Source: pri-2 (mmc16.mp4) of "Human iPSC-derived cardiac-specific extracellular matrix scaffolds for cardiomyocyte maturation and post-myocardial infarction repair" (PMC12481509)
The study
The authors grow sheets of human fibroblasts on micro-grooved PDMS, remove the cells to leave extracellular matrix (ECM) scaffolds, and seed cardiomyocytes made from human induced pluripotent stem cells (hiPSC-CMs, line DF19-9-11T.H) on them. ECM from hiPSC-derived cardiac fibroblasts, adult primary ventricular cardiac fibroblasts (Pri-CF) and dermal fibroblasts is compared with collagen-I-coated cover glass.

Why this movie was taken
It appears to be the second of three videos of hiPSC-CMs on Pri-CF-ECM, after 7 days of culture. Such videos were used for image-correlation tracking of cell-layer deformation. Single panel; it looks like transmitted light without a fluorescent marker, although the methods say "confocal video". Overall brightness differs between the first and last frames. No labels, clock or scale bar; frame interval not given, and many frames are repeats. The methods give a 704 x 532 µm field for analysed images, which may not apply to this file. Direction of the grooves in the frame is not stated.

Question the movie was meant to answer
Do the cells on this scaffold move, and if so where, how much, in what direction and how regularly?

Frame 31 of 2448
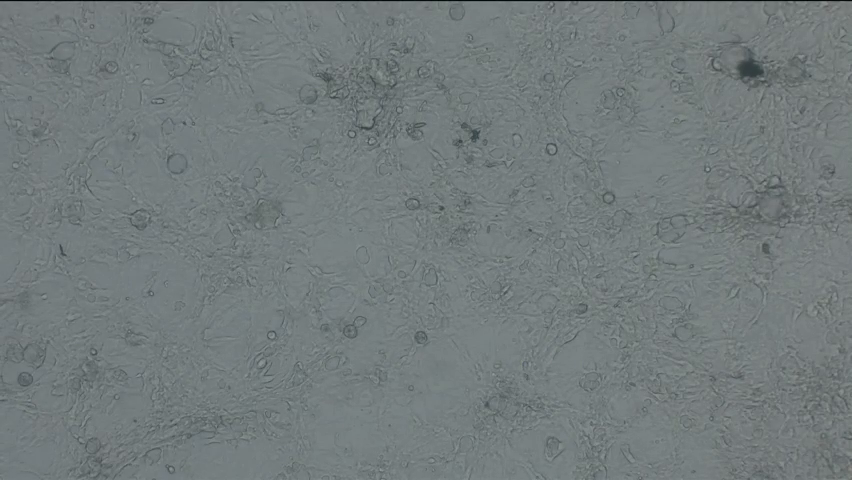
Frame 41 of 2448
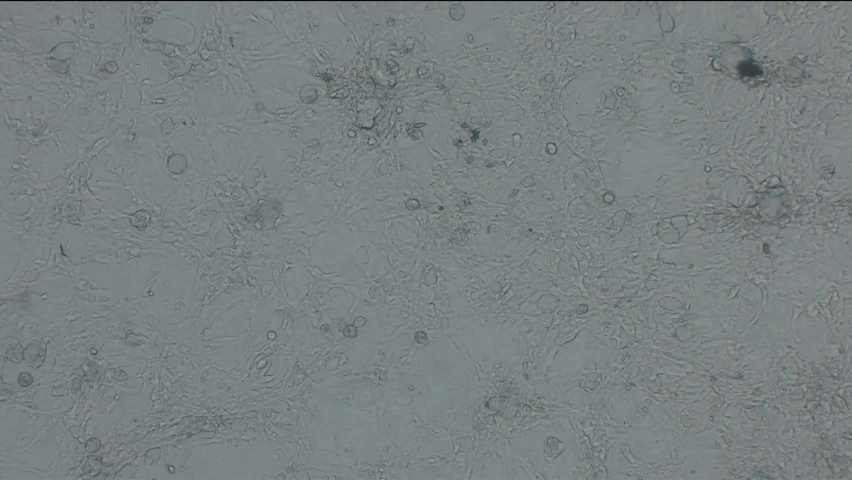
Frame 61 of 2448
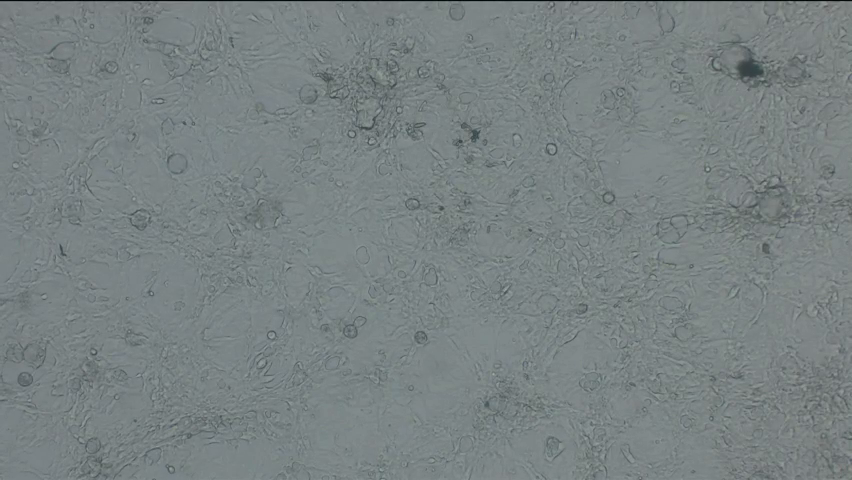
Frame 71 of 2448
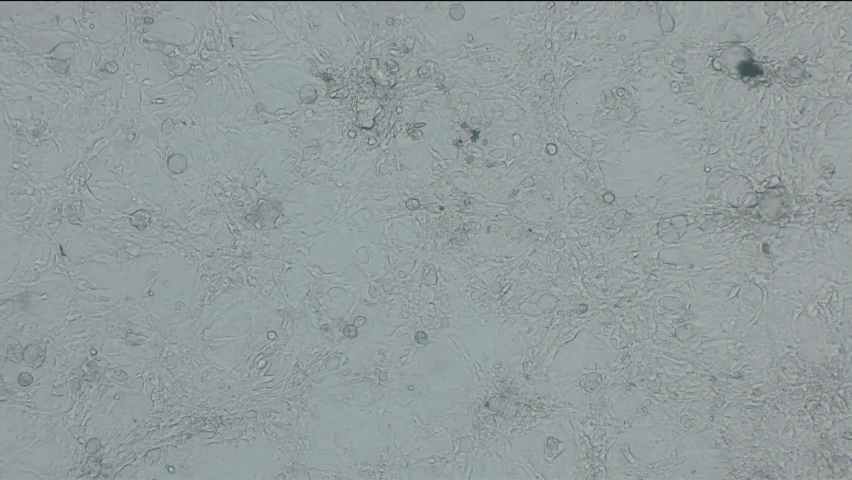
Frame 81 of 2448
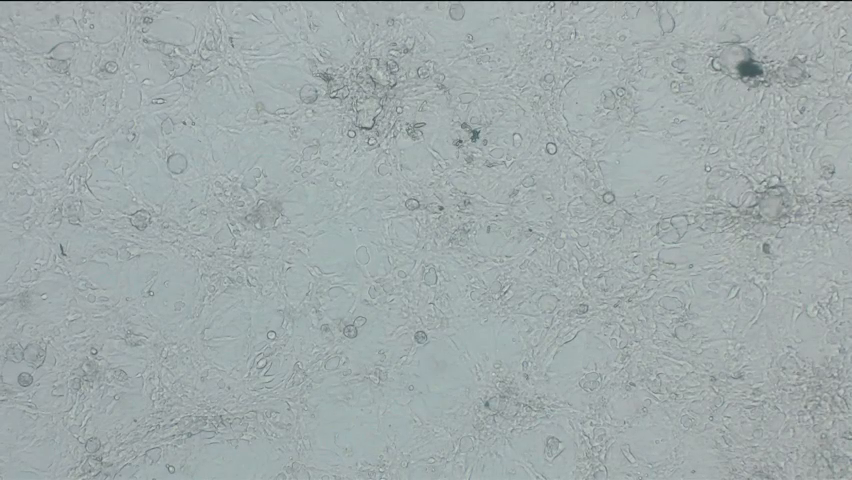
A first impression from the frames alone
One cell group repeatedly narrows alone while the surrounding beating layer is at rest. The lobed group narrows, its walls thicken and bend, and it shifts away from the aggregate while the cells around it stay put (frames 31, 66 and 101, later near 1216, 1346 and 1666, and in about half of the pauses overall). In each shared beat it does the reverse: it is drawn toward the aggregate and widens slightly. It is therefore mechanically attached to the layer but seems to deform on its own timing. Inference: this may be a cardiomyocte with poor gap-junction coupling and its own pacemaking, or one with spontaneous sarcoplasmic reticulum calcium release. It may also be a non-contractile or vacuolated body that changes shape passively, since no marker shows that it is a cardiomyocyte. Local compression refresh and a small focus change are further alternatives.

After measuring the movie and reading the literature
A cell clump twitches between the sheet's beats
In one movie of beating human stem-cell-derived heart cells, a small clump squeezes by itself in 43 of 58 pauses between the sheet's beats, almost always late in the pause, and the sheet's rhythm does not change; why it does so is untested.

Untested first: nothing here shows that the group contains cardiomyocytes, or what triggers it. Calcium or voltage imaging, troponin staining and blebbistatin were not available.

What is seen is real local motion. A lobed group near the right-hand aggregate squeezes while the sheet rests. The four tiles covering it are the only clear outliers in the field at rest (0.61 to 0.14, next tile 0.048). It narrows 1.1-1.7 px over about 27 px in large events, while a control pair below changes at most 0.11 px. Twitches occur in 43 of 58 pauses; 15 pauses have none.

The reader's account needs two corrections. The timing is not the group's own: 1 of 43 twitches falls in early diastole, where about 30% of rest frames lie (p=6e-6). And the group does not do the reverse in every beat: it narrows with the sheet in 17 of 59. This occurs in 2 of 28 beats soon after a twitch and 13 of 26 after more recovery, but in 2 of 5 after the longest wait. A stricter measure gives 2 of 28, 9 of 26 and 1 of 5 (p=0.023), and a plain twitch/no-twitch split showed no difference. So recovery-dependent capture is suggestive only. The longer wait after co-narrowing survives the stricter test (32.5 against 24.8 frames, p=3e-4). The sheet's cycle did not differ with twitches, though only 8 cycles lacked one.

I infer a small contractile group, weakly linked to the sheet, whose late twitch is reset or triggered by each beat and does not drive the sheet. A beat-reset pacemaker and delayed calcium release cannot be separated; latency after uncaptured beats ignores the previous twitch, against a private clock. A passive vesicular body pulled by an unseen cell remains possible. Five-frame sampling, compression and thresholds chosen after seeing the traces limit all timing claims.

It repeats clearly in 1 of 5 other movies: in hpsc-1 a rounded body twitches in 28 pauses, at phase 0.58-0.82, moving up to 0.57 px against 0.15 px outside. Collagen-1 and pri-3 are weak; pri-1 and hDF-1 are not cleanly testable. The effect is thus not tied to one scaffold, and two bodies do not give a frequency.

The source paper's relevant figures 4, 6, 7 and 8, the text passages read and the supplement captions do not report it. The nearest paper opened, PMC12900431, already resets hiPSC-CM spheroids and models modulated parasystole. What remains new is this label-free instance within beating sheets.

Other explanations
(a) Beat-triggered delayed calcium release: about 25%, as a mechanism inside the best explanation rather than against it. For: beat-locked latency, independent of previous twitch. Against: nothing decisive; calcium imaging needed.
(b) Free, uncoupled pacemaker (the reader's 'own timing'): under 5%. Against: 1 of 43 events in early phase, slope near 0.
(c) Passive vesicular body pulled by an unseen contractile cell: about 25%. For: vesicle-like look here and in hpsc-1. It would still be a local, off-beat contraction nearby. Against: no moving neighbour seen; out-of-focus cells cannot be excluded.
(d) Passive late recoil from the shared beat: about 8%. For: beat-locked latency, nearly one event per cycle. Against: abrupt onset from a flat baseline, amplitude exceeding the beat movement, still surround.
(e) Compression, focus or exposure: about 2%. Against: coherent outline movement confined to four tiles. Codec skipping may cause the 0.2-0.3 px plateaux and hence some of the 'in-beat' class.
(f) Multiphasic contraction on stiff substrate (PMC9299844): about 5%. There, extra peaks belong to one contraction transient, not to a still pause.

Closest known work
Nearest opened: PMC12900431 (selected passages). It measures phase response curves of hiPSC-CM spheroids under optogenetic pulses and builds a modulated-parasystole model with a focus period, refractory period and resetting. Same: a spontaneously beating hiPSC-CM focus reset by outside beats. Differs: imposed stimuli and voltage recording, clinical ECGs; not a clump inside its own beating sheet. Left as new: only this label-free instance in two culture movies.
PMC9299844 (opened, selected passages): local multiphasic contraction over about 100 um in hiPSC-CM monolayers on rigid surfaces with identical action potentials. Same: mechanical heterogeneity. Differs: no lone twitch in a quiet pause in the passages read.
Abstract only: PMC6610482 (geometry and cell heterogeneity impair conduction); PMC5797104 (mechanical entrainment theory); PMC9541716 (mechano-electrical feedback).
Established knowledge: asynchronous foci and aftercontractions are common in immature cardiomyocyte cultures.

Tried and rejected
Drift and exposure: frames high-pass normalised, surround still. Key-frame locking: event frames modulo 300 scattered. Free faster clock: own intervals cluster at 30-35 frames, but latency after an uncaptured beat ignored prior lead (narrow range of leads). Group drives sheet: own and next cycle unchanged. Thresholds: 1.5 px found only 10 events, 0.3 px picked up plateaux. 'Exactly once per cycle' (59 against 59 peaks) mixed solo and in-beat peaks and is dropped; 15 of 58 pauses have no event. Earlier denominator 13 of 24 for in-beat narrowing corrected to 13 of 26, and 2 of 5 added. First run over other movies gave no output, redone.

